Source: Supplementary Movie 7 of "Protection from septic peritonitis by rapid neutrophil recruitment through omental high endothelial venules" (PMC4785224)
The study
The authors use intravital microscopy of the exteriorized omentum in anaesthetised mice, together with blocking antibodies, to examine how neutrophils interact with high endothelial venules (HEVs), specialised venules in immune cell clusters called milky spots, during inflammation.

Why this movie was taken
It is one of a set in which a single adhesion molecule is blocked. Here a Ly6G-tdTomato neutrophil reporter mouse, with the omentum inflamed by TNFα, received a blocking antibody against E-selectin (CD62E), an adhesion molecule of the endothelium. Neutrophils are displayed in green and the blood tracer in blue; overlap looks cyan. It is a single high-magnification view of a milky spot HEV; no separate HEV marker is listed for this movie, and no label in the frames points to the HEV. The printed clock runs from 00:00 to 09:45, read as min:s (about 15 s per frame over 40 frames). Scale bar 50 µm.

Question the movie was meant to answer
How do neutrophils inside the vessel behave and move over time when E-selectin is blocked?

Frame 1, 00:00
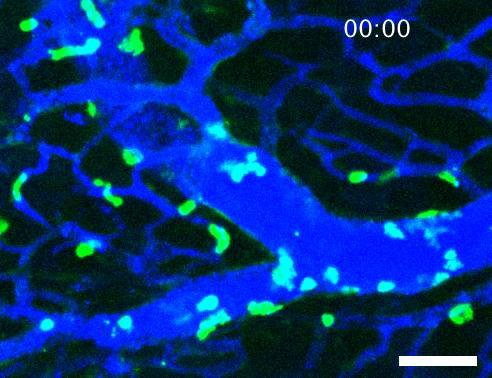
Neutrophils in this inflamed omentum are being recruited from blood, and many already occupy the venules of the milky spot. Normally, TNFα makes venular endothelium display selectins and integrin ligands. Selectins catch passing neutrophils and let them roll, then chemokine-activated integrins arrest them so that they can crawl and cross the wall. In other vascular beds, E-selectin slows rolling and helps prime integrins, while P- and L-selectin can also mediate capture. Here antibody blocks E-selectin, testing whether neutrophils can still hold on in an HEV, or whether they detach or keep moving.

The tracer fills a broad venule, roughly 45 µm across, where branches join within a capillary mesh; its size and the neutrophils gathered in it make it the probable HEV. Despite the block, Ly6G-tdTomato neutrophils overlap the tracer singly and in clumps, many along the lower wall and at the fork where two branches meet. Such clumps could be cells attached to one another or simply neighbours on the wall. Elongated neutrophils in narrow capillaries are probably squeezed to fit the lumen, while those showing little tracer overlap may have left the blood or may be displacing plasma. A single frame cannot separate rolling, arrest and crawling, nor show whether these cells bound before the antibody acted.

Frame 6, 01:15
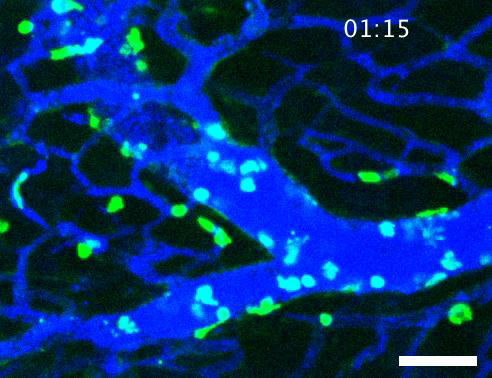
Without functional E-selectin, many neutrophils still hold onto the endothelium of the probable HEV. Several on its lower wall shift only a few micrometres by 01:15, which fits firm arrest or slow crawling rather than rolling. The images at 00:00 and 00:15 are identical, so this holds for about 60 s of real observation. It suggests that integrins hold these cells, although some may have bound before the antibody acted. Elsewhere the population rearranges: the clump at the fork loosens into separate cells, as does the one in the upper trunk, and extra neutrophils appear there. Part of these clumps was therefore neighbours on the wall rather than fused aggregates. The 15 s sampling leaves the arrivals' route uncertain and would miss fast rolling.

In the capillary mesh, one neutrophil squeezes past a narrow vessel from one tissue gap to the next. At first it has tracer-free lobes on both sides and overlaps tracer only where the capillary lies between them; it then draws its rear across and rounds up in the far gap by 01:00–01:15. The capillary's tracer column stays unbroken throughout, so the cell is probably already outside the blood, although late diapedesis cannot be excluded.

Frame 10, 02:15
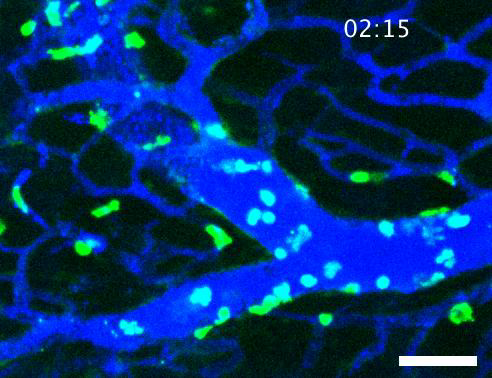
E-selectin blockade leaves a mixture of held and travelling neutrophils in the probable HEV. On the lower wall and in the ragged group at the fork, many stay nearly in place for the minute, as arrested cells would. In the upper trunk, one neutrophil advances about 15 µm toward the fork in small steps, a crawling speed that probably reflects integrins binding and releasing. Others beside it change position by roughly 15–30 µm between frames, or appear and vanish, suggesting slow rolling or detachment, although I cannot match every cell. Near the fork, cells draw closer to the lower-wall group and form a chain, more like local crawling than passive drift.

Outside the HEV, a neutrophil in the extravascular gap stretches from a rounded shape into a rod, consistent with polarisation for migration. Another, at a capillary junction, elongates and is gone 15 s later, probably carried off or moved out of focus; this is not evidence of exit.

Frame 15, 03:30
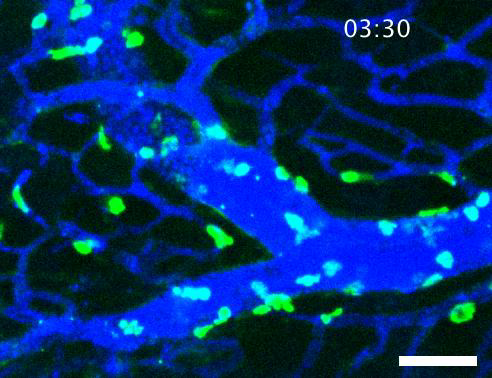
Neutrophils in the probable HEV still move under E-selectin blockade, but in different modes. In the upper trunk, one neutrophil advances about 22 µm in 75 s, in small steps, until it meets the branched group at the fork. That is quick crawling, at about 0.3 µm/s; in mouse cremaster venules, leukocytes rolling on P-selectin average roughly 33 µm/s (PMC3102115). Its two companions are gone by 02:30, when another cell appears by the opposite wall for a single frame, so some bonds are brief, or those cells left focus.

Nearby, one neutrophil stays put while its neighbour shifts about 11 µm toward the wall. The thin process between them shortens, and the first cell rounds up beside a small separate speck, possibly a membrane fragment left by a broken tether. In the lower-wall group, neutrophils push finger-like, tracer-free lobes outward past the lumen's edge from 02:30, while their bodies still overlap tracer. They are probably probing or starting to cross the wall; no cell completes exit here.

Outside, the rod-shaped neutrophil rounds up again after moving only about 7 µm, so its polarisation was transient. Another slims and moves about 14 µm beside a capillary.

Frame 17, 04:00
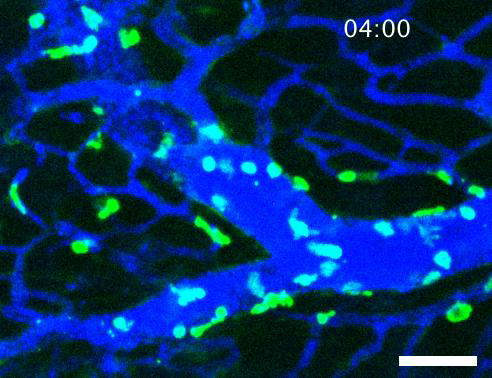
Neutrophils can still enter the probable HEV and slow down on its endothelium despite E-selectin blockade, so other bonds must supply some of the braking. The likeliest match is a rounded cell at the head of the upper trunk that travels about 32 µm by 03:45, then only about 12 µm by 04:00. Its first step averages 2 µm/s, too fast for crawling and consistent with slow or interrupted rolling; P- or L-selectin, with integrins, may provide the grip. Just ahead, neighbours by the wall barely move. A neutrophil appears mid-trunk at 03:45, and an elongated one joins the fork group by 04:00. If these are one cell, it covered over 50 µm, showing that braking varies.

Farther along the HEV, one neutrophil at the upper wall moves about 4 µm into the mouth of a capillary that opens there. It loses tracer overlap as it fills the narrow opening and tracer dims around it, so it is probably entering the side branch rather than crossing the wall.

In the tissue, the rounded neutrophil becomes two-lobed, while another between the branches lengthens to about 27 µm along the wall; both are repolarising.

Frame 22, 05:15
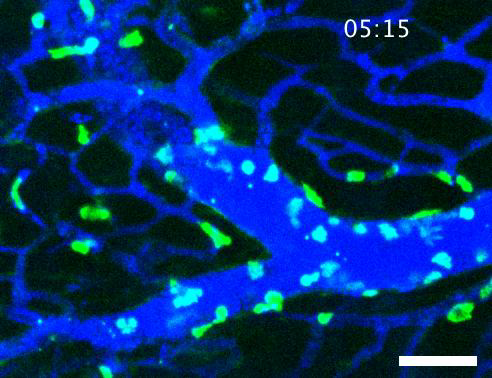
Short-lived and lasting bonds still coexist in the probable HEV under E-selectin blockade. One upper-trunk neutrophil and an elongated cell at the fork disappear within about 30 s, either released or out of focus, while two upper-trunk neighbours shift only a few micrometres in 75 s, probably held by integrins. The branched body at the fork resolves into two neutrophils roughly 20 µm apart, so it was at least partly adjoining cells. At the trunk's head, the group enlarges as neutrophils gather there.

Along the HEV's upper wall, a neutrophil with little tracer overlap lengthens and advances about 10 µm toward the fork, probably crawling on or within the vessel wall. Farther along, the neutrophil at the capillary mouth moves about 10 µm up the side branch and stretches, and tracer in that segment fades as the cell fills it. It is crawling inside the capillary, probably against flow if this branch drains into the HEV.

In the mesh, a neutrophil straddles a capillary as two lobes at 04:15, draws its rear across by about 05:00, then stretches into the neighbouring gap. It is squeezing past the capillary or finishing diapedesis; low tracer overlap at the start favours the former. Motility beyond the lumen therefore persists.

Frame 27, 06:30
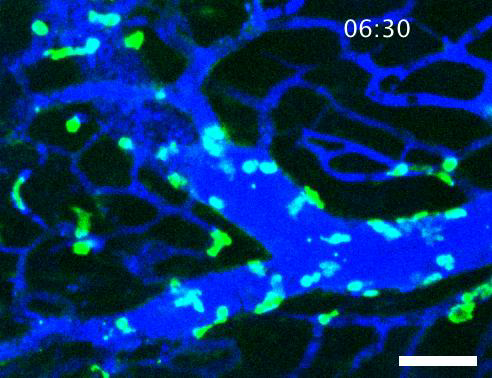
E-selectin blockade still leaves most neutrophils in the probable HEV attached, and local crawling is more evident than release. Along its upper wall, separate cells draw into an elongated chain by 06:00, and a cell farther along flattens against the wall. In the trunk, two neighbours close their gap, while a mid-HEV cell shifts only about 11 µm and stretches, so integrins are probably carrying the load. At the fork, a neutrophil on the wall of the lower branch keeps a small tracer-free cap beyond the lumen's edge without going further, probably probing an exit site. Exchange continues too: one neutrophil appears by the trunk's wall by 06:30.

In the mesh, a neutrophil crawls about 27 µm along a capillary in 75 s, first interrupting the tracer, which fills the segment once the cell leaves. The cell in the HEV's side branch does the same: it passes the junction and tracer returns behind it. Both are intraluminal cells displacing plasma, so low overlap alone does not prove exit.

In the tissue, the two-lobed neutrophil branches by 05:45, then turns roughly 90° and reaches a neighbour by 06:30. It probably retracts one front as another wins; a chemoattractant cue from that neighbour is possible but untested here.

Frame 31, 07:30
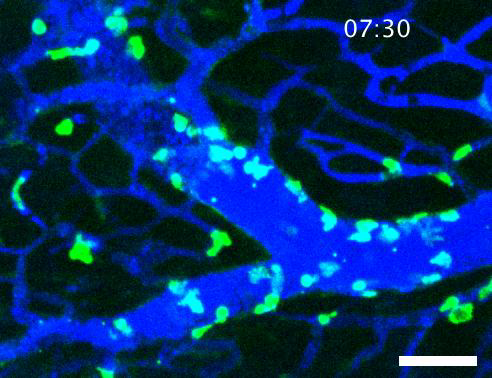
Neutrophils in the probable HEV keep crawling while attached despite E-selectin blockade, the kind of movement integrin turnover would support. The stretched mid-HEV cell advances about 13 µm in 45 s, meeting a neutrophil at the upper wall by 07:15. That wall chain has already split into separate cells by 07:00. Most lower-wall neighbours barely move, so firm arrest persists, and their group extends a curved chain across the mouth of the lower branch toward the fork.

Weaker bonds act along the trunk's inner wall. Twice, at 06:30–06:45 and 07:00–07:15, a neutrophil there disappears as another appears at the fork tip, and each tip cell is gone 15 s later. If each pair is one cell, it covered 40–50 µm at about 3 µm/s, so successive cells may be rolling slowly along the same stretch of endothelium.

Nearer the fork, an upper-wall neutrophil slides about 16 µm along the wall, then bulges into tracer. It was probably crawling on the luminal face, although return from within the wall is possible.

In the mesh, a neutrophil withdraws its thin rear and tracer refills the segment by 07:30, again suggesting luminal plugging. In the tissue, the branched neutrophil draws in beside its neighbour, forming one compact body; contact alone does not establish signalling.

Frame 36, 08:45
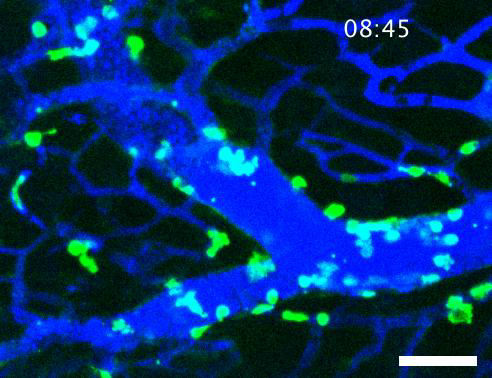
Neutrophils accumulate briefly on the upper wall of the probable HEV and appear to complete exit there without functional E-selectin. At 07:45 a smear about 30 µm long beside this wall probably records a cell rolling during the exposure. Cells crowd the wall just downstream, and the area they cover grows about 1.5-fold between 07:30 and 08:15, before easing.

Nearer the fork, two upper-wall cells overlap tracer at first. One loses that overlap by about 08:00–08:15, while the other shifts outward, most clearly after 08:15, and both round up beyond the lumen's edge. They may still lie beneath the endothelium; elsewhere, crossing neutrophils often stay between endothelium and basement membrane for over 20 min (PMC6456621).

Luminal adhesion persists: trunk neutrophils draw into one clump, and many lower-wall cells hold position. At the fork, the curved chain breaks by 08:15, and a cell at its apex then pushes a growing tracer-free edge past the wall, probably starting to cross.

In the tissue, a neutrophil crawls about 20 µm in 75 s, its broad front leading and a thin rear process stretching behind, probably a uropod slow to detach. The compact pair separates again by 08:45. Movement beyond the vessel therefore continues; this movie alone cannot show whether the block reduced exit.

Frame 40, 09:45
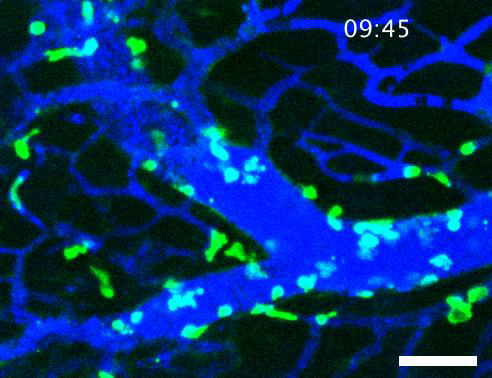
Neutrophils still complete the recruitment sequence in the probable HEV under E-selectin blockade, and diapedesis is now clearest at the fork. A neutrophil there pushes a steadily larger tracer-free lobe into the tissue wedge. By 09:45 its body lies roughly 12 µm from where it crossed, trailing a thin process toward the wall, while a neighbour stays in the tracer. The slow rear is probably its uropod squeezing out last.

New attachment probably continues too: two neutrophils appear in the lower branch at 09:30 and are still there 15 s later. P-selectin, or L-selectin binding the HEV's own addressin, could hold them with integrins; antibody to that addressin strongly cuts neutrophil entry into the inflamed mouse peritoneum (PMC11196655). The trunk clump loosens into separate cells, and the crowd on the upper wall thins.

Of the two upper-wall cells I judged to have exited, one stays tracer-free and crawls about 9 µm, but the other regains overlap. A luminal cell lay just beneath it at 09:00, so that cell may have joined it, or it may have re-entered.

In the tissue, the paired neutrophils stay linked by a thin process until about 09:15; one then crawls away. Without an unblocked comparison, the movie shows E-selectin is not strictly required, not that it has no role.

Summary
Neutrophils leave blood in steps: selectins capture them, integrins arrest them and let them crawl, and they then cross the venule wall. TNFα primes this sequence; here antibody blocks E-selectin. From 00:00, neutrophils occupy the probable HEV, and many near its lower wall stay nearly in place for minutes, consistent with integrin-held arrest. Others crawl: one advanced about 37 µm down the trunk between 01:15 and 03:30. A few move faster, at roughly 2–3 µm/s if matched correctly, as at 03:45–04:00 and along the trunk's inner wall at 06:30–07:15, suggesting slow rolling on other bonds. Some appear or vanish within one or two frames, through brief binding, release or a change of focus.

Neutrophils gathered along the upper wall from about 05:15, peaked at 07:45–08:15 and then thinned. Wall cells pushed lobes outward from 02:30. From 08:00 two cells seemed to exit, though one later regained tracer overlap. The clearest exit was at the fork, starting about 08:15 and well advanced by 09:45. Other neutrophils crawled inside capillaries; one entered a side branch of the HEV at 04:00. In the tissue, neutrophils repeatedly rounded up, polarised and crawled.

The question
With E-selectin blocked, neutrophils in the probable HEV mostly stay attached or crawl slowly; a minority move in faster steps or disappear, and a few probably exit. About 72% of the area that neutrophils cover in the vessel is still covered 30 s later, and total coverage does not fall. In the companion movie with Mac-1 blocked, most neutrophils are rolling streaks and only about 23% of the area is retained, which fits integrins as the main anchor, although its frames merge about 2 s of images. The movie answers the question partly. Held and crawling cells are clear, but 15 s sampling cannot follow ordinary rolling. Some cells may have bound before the antibody acted, blockade efficiency is not shown, and without a matched unblocked comparison a reduced capture rate or altered rolling speed could be missed.

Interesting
1. A large neutrophil-marked cell outside the HEV, below its lower wall, has a dark core. It is alone at first, gains a close neighbour at about 06:30 and a second by 09:30. This could be early swarming, or a macrophage holding neutrophil material; I am confident of the gathering, unsure of signalling. Test: LTB4-receptor blockade and a macrophage label, with longer 3D imaging.

2. A curved neutrophil stays in one capillary throughout, while others crawl and displace tracer. Its retention could reflect adhesion or mechanical trapping. I am confident it stays, unsure why. Test: integrin blockade, with cell-stiffness measurements.

3. Sharp tracer-free gaps sit in one capillary from about 06:15. The first barely moves for 75 s, then creeps along, and a second joins it. They may be unlabelled blood cells in almost stalled flow. I am moderately confident that this capillary stalls. If flow also slowed in the HEV, reduced shear could support adhesion without E-selectin; my confidence in that is low. Test: label erythrocytes and platelets and measure flow by fast line scans.

